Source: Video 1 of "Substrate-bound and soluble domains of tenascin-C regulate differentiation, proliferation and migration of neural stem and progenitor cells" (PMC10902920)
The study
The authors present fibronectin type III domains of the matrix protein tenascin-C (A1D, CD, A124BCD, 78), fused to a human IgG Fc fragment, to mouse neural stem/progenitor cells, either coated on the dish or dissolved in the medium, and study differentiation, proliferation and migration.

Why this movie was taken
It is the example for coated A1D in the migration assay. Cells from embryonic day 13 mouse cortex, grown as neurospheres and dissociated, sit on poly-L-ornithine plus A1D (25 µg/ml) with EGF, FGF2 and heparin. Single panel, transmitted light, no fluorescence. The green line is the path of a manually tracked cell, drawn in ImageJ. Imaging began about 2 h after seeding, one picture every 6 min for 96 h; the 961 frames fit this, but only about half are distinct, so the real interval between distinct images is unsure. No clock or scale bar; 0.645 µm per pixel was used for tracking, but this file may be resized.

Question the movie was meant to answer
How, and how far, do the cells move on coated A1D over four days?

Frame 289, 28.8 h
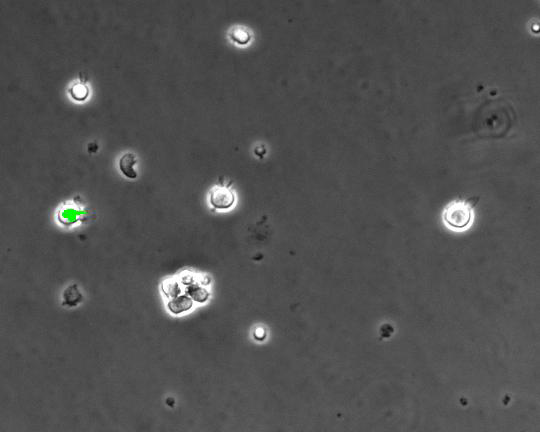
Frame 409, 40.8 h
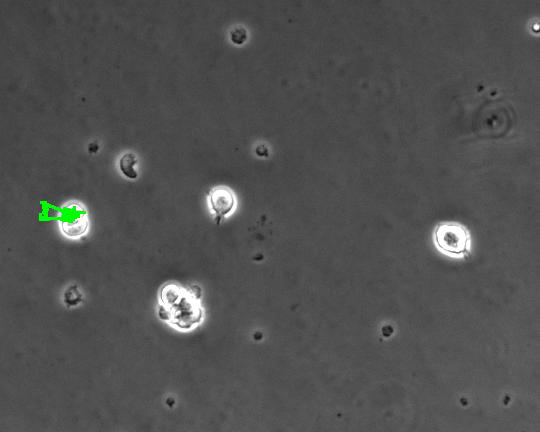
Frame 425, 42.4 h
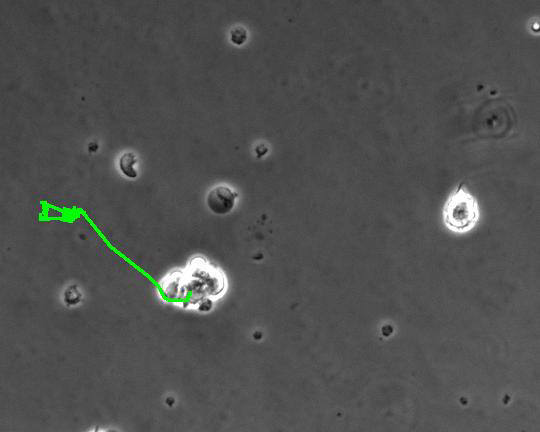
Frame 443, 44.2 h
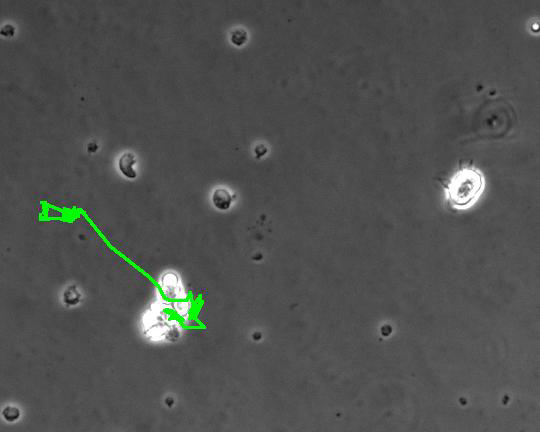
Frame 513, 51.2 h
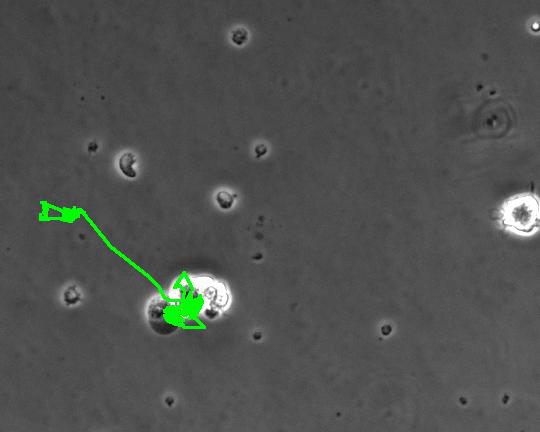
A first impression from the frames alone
A progenitor repeatedly becomes two equal lobes and then one body again. Seen: two equal touching spheres at 36.6 h, one ragged body at 36.8 h, an elongated body with two granular interiors at 46.2-46.4 h, and two equal lobes at 49.0-49.3 h that are single by 49.6 h. The cell stays large and no separate daughters follow. Established: cytokinesis can regress and leave a binucleate or polyploid cell, and weak substrate adhesion is one known way to hinder separation. Inference: repeated failed division on a poorly gripped coating would explain few divisions and large survivors despite EGF and FGF2. Two adherent cells restacking vertically, or shape oscillation of one cell, fit the same outlines. Three episodes within 13 h is short for repeated complete cycles, which favours restacking or shape oscillation for at least some of them.

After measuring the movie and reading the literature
Sister cells stack, mimicking one cell dividing repeatedly
A neural progenitor probably divided once at about 36.6 h, and its two daughters stayed stuck together, so that from above they looked like one body when piled up and like two when side by side.

Neural progenitors grown with EGF and FGF2 form loosely held spheres. The question was whether one isolated cell on coated A1D repeatedly tried and failed to divide, or whether something simpler makes the same outlines. The decisive test, counting nuclei, cannot be made: the movie has no label, and the pair leaves the field before it could separate.

The outlines themselves are real. The cell is the larger of two founders; the smaller one dies. The survivor stays a single growing body until frame 365, with 0 of 88 measured frames elongated. It then rounds up smoothly and at frame 367 is two smooth equal spheres with about the mother's total volume. That looks like an ordinary equal division. One image later it looks single. Over frames 367-507, 8 of 71 frames are elongated or lobed, in five episodes, and only the first has the look of mitosis.

I read this as two sisters that stay attached and overlap in height, at about 82%. The best support comes from pairs elsewhere, 3 of 3 examined. With soluble A1D (Video 6) a cell divides early, appears as one body at frames 241 and 281, and is later two large bounded cells. In coated control (Video 5) a pair goes two, one, two within frames 239-243; later one body dies and the other survives. On coated 78 (Video 3) a pair goes two, one, two within frames 241-249. So the appearance needs neither failed division nor A1D. These pairs were selected, so no frequency follows.

Several measurements do not help my reading. Three single cells in the same movie also elongate and dip in area, so shape and size alone prove nothing. The small single outlines, 0.7 of the mother's area, occur in only 2 of 71 frames, and their ring radius lies between daughter and mother. The quick return to one outline at frame 369, at nearly the mother's size, leaves furrow regression possible at about 12%.

The paper does not comment on this cell, though Figure 10 appears to show it and Figure 11 the Video 6 pair. It does say that divisions within spheres could not be seen and reports no significant difference in divisions among coatings. Sticky contact between neural stem cells is known (PMC3367915), as is binucleation in poorly attached fibroblasts (PMC4571092). What remains is a practical caution: in label-free tracking, a two-cell clone can pass for one large cell.

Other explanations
1. Cytokinesis regression at 367-369 to a binucleate cell that later lobes. About 12%. For: the cleft is lost within 12 min; the single outline then has nearly the mother's size (median 1221 against 1342) and a ring radius nearer the mother's; weak adhesion causes such failure in fibroblasts (PMC4571092). Against: bounded lobes return; the same one-two-one change occurs in pairs shown to be two cells in Videos 5 and 6.
2. Repeated failed divisions, as the first reader inferred. About 2%. Against: 1 of 5 episodes looks mitotic; the others lack prior smooth rounding, though 12-min sampling could miss a brief stage.
3. Shape change of one undivided cell. About 3%. For: 3 of 3 single cells tested exceed the aspect ratio limit at times. Against: two equal smooth spheres at 367; this cell stayed round in 88 of 88 earlier frames.
4. File artefact. Below 1%. The defocused frames seen (185, 359) lie outside the episodes.

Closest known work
Nearest: PMC3367915 (opened by passages). Neural stem cells in contact for about 5 s adhere irreversibly, by membrane or filopodia. Same: stable contact between rounded progenitors. Differs: cells brought together by optical trap, not sisters. Left as new: only that a sister pair can alternate between one and two outlines in label-free time-lapse, a tracking caution rather than new biology.
PMC4571092 (opened by passages): fibroblasts on soft matrix or in suspension can fail after the bridge stage and become binucleate, after daughters stayed linked by midbodies for long periods. Same: the idea of weak adhesion hindering division. Differs: fibroblasts, stained nuclei, slow regression.
PMC6078350 (opened by passages): tracking of spinal cord progenitors with and without tenascin-C; daughters first visible at 30 min, some lost in tracking. Differs: adherent on another substrate, no stacking described in the passages read.
PMC5438690 (abstract opening only): more binucleate cells in tumour spheroids. Not opened.

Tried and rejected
Aspect ratio and projected area as proof of two cells: rejected after three single cells in the same movie failed to stay below the limits. I had first used the 0.7 area as the best evidence; that is withdrawn. Dark-ring radius: used only at 365 and 367; elsewhere it gave values that do not favour my reading. The automatic measure missed two-lobed frame 243 in Video 5 (aspect ratio 1.05), so the control pairs were judged by eye. First segmentation script failed. Founder pair as a merged cell: rejected, the smaller one dies. Six literature searches found no direct description of sister stacking; this is weak evidence of absence.

